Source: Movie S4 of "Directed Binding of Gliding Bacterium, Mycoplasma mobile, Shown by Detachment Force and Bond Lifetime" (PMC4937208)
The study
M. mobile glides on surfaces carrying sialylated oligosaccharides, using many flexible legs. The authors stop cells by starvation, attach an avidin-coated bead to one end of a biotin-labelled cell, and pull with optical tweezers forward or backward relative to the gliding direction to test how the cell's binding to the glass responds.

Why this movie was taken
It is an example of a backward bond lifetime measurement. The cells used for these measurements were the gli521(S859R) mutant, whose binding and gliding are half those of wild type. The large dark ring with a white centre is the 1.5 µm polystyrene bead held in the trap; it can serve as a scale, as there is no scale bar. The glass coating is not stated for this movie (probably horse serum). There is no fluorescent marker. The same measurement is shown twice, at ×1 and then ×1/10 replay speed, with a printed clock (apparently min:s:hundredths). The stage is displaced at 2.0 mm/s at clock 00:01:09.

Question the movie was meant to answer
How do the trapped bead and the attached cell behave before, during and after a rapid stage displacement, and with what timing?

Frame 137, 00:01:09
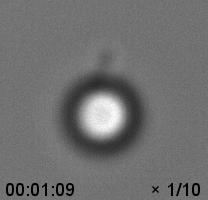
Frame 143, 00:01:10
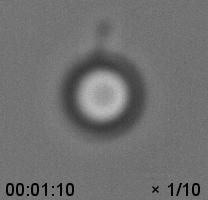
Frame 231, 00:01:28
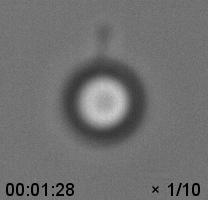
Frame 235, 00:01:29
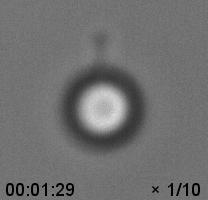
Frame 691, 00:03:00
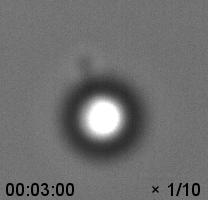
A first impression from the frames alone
The backward attachment fails in discrete stages, and each hold lasts longer as the load falls. Seen: the bead is pulled about 0.4 µm out, creeps, slips at 00:01:28-00:01:29, holds for about 0.35-0.45 s, slips at 00:01:56-00:01:57, holds for about 0.8-0.9 s, creeps from 00:02:49 and reaches its final position at 00:02:56. The loaded hold before the first slip was only about 0.3 s. Relative to the final bead position, the three holds sit at roughly 3/4, 1/3 and 1/8 of the peak displacement (rough reading). Known: an optical trap pulls about in proportion to displacement, and slip bonds last longer at lower force. Inference: the recorded bond lifetime is a chain of failures by a group of legs that shares a falling load, so it is not the lifetime of one bond at one force. One trajectory may hold a short force-lifetime series.

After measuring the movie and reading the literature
Backward-pulled cell lets go in stages
In one movie of one cell, a resting Mycoplasma pulled backward by a trapped bead comes off the glass in three main slips with creep between them, and this is very probably the run the paper already plots in Figure 4A.

What cannot be tested comes first. This is one pull of one cell, shown at two speeds. There is no second fast-pull movie, no cell-free bead and no stated coating. The one other movie opened, a slow pull, shows no timed holds (0 of 1).

A starved Mycoplasma mobile cell is jerked with the glass while the trap pulls it backward until it lets go. The first reader saw release in stages, and that is correct. The bead peaks at 24.5 px, creeps from 18.8 to 15.3 px, holds near 7.8 px, then at 3.2 px with a short shoulder, and reaches zero. The clock counts sixtieths of a second; the intervals to the slips are 0.31, 0.47 and 0.99 s.

In 3 of 3 main slips the far end of the cell moves at least as far as the bead (7.0 and 8.4 px; 3.3 and 5.9; 2.0 and 4.1). So the bead is not peeling from the cell, and the grip on the glass gives way. Recoil of the stretched body adds to the later two slips. Which molecules fail is not seen. The paper's free-sugar result favours legs, but its nonspecifically bound cells gave as many events per backward run (4.3 against 4.0), so staged release alone does not identify legs.

The paper already reports this. Fig. 4A 'Backward' matches in timing (0.30, 0.47, 0.99 s) and level (r = 0.998, nine readings by eye), with one mismatch in the pre-pull level. It is very probably this run. It marks about eleven ruptures, and the text describes step-by-step detachment through multiple legs, scoring each step separately; Fig. 5B draws it.

That holds lengthen because load falls is not established. Three ordered values occur by chance one time in six. The short intervals between marked ruptures and the forward trace break the order, and pooled backward lifetimes fall to about 60 pN and then rise toward 120 pN. Only long survival near 20 pN agrees. Force is not proportional to displacement beyond about 300 nm.

One untested detail may go beyond the paper. It calls the small movement after the jump likely cell elongation. Here bead and head return almost together (5.5 and 5.05 px), and over nine tenths of the early stretch was present in the first frame after the jump. Early slip or stage settling would both do this, and no glass landmark separates them. Overall: real, ordinary and already published.

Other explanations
1. Bead-cell links unzip. Against: the far end of the cell moves with the bead in 3 of 3 slips. About 4%.
2. Bead sticks to glass or debris. Against: cell taut and moving in step. No cell-free bead run is shown, so untested. About 3%.
3. Elongation or recoil of the cell body. Slip 1 is mainly translation: head-bead distance was about +10 to +11.6 px over rest before it and about +10 px after, with displacement more than halved. But recoil is real later: in slip 2 and the last slip the head moves about twice as far as the bead, and the hold-1 creep is only partly translation (bead 3.7, head 2.0 px). About 8% as the main cause of the steps.
4. Tracking or focus artefact. Core and ring centroids agree within about 0.5 px while loaded; they differ by about 0.5 px before the pull. The white core saturates in hold 3, the ring does not. Both replay copies agree. Under 1%.
5. Stage still moving. The background is fixed to the camera, so there is no glass landmark. Stage settling cannot be excluded in the first 0.05 s; for slips 0.3-1.8 s later it is unlikely but not measured.
6. Non-leg adhesion of the cell to glass. Gives the same staged release (see best explanation); about 30% and not separable in this movie.
(Rival 6 concerns which molecules fail, so it overlaps the 85%.)

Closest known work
PMC4937208 (source, read): nearest. Same assay, very probably the same trace, same stepwise, multi-leg reading; its pooled backward data are non-monotonic, unlike the first reader's slip-bond expectation. What is left as new: nothing in the main finding; only the untested caveat in novel_case.
PMC8498583 (opened, passages): M. pneumoniae in a trap; active steps and detachment, not passive hold times.
PMC6935860 (opened, passages): later M. mobile model keeping directed foot release; no detachment traces in those passages.
PMC4297987 (opened, passages): theory of force-history dependence of catch bonds; not Mycoplasma.
PMC13384492 (opened, passages): vertical load in single-bead traps affects kinesin release; different system.
PMC8741823, PMC10977658, PMC4256016: search abstracts only.

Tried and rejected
Holds in pN: laser power unknown. Clock as hundredths: rejected by the rollover. First head-centroid method used a window moving with the bead and was biased; replaced by edge and template tracking. Background correlation to find the glass: only the camera-fixed pattern. The 'final' head value of a check (-17 px) is a template mismatch after the swing; the last slip is quoted from frames 667-673 of a check. S2 as a repeat: different protocol, and no holds seen. Fig. 4B read by eye, not digitised.

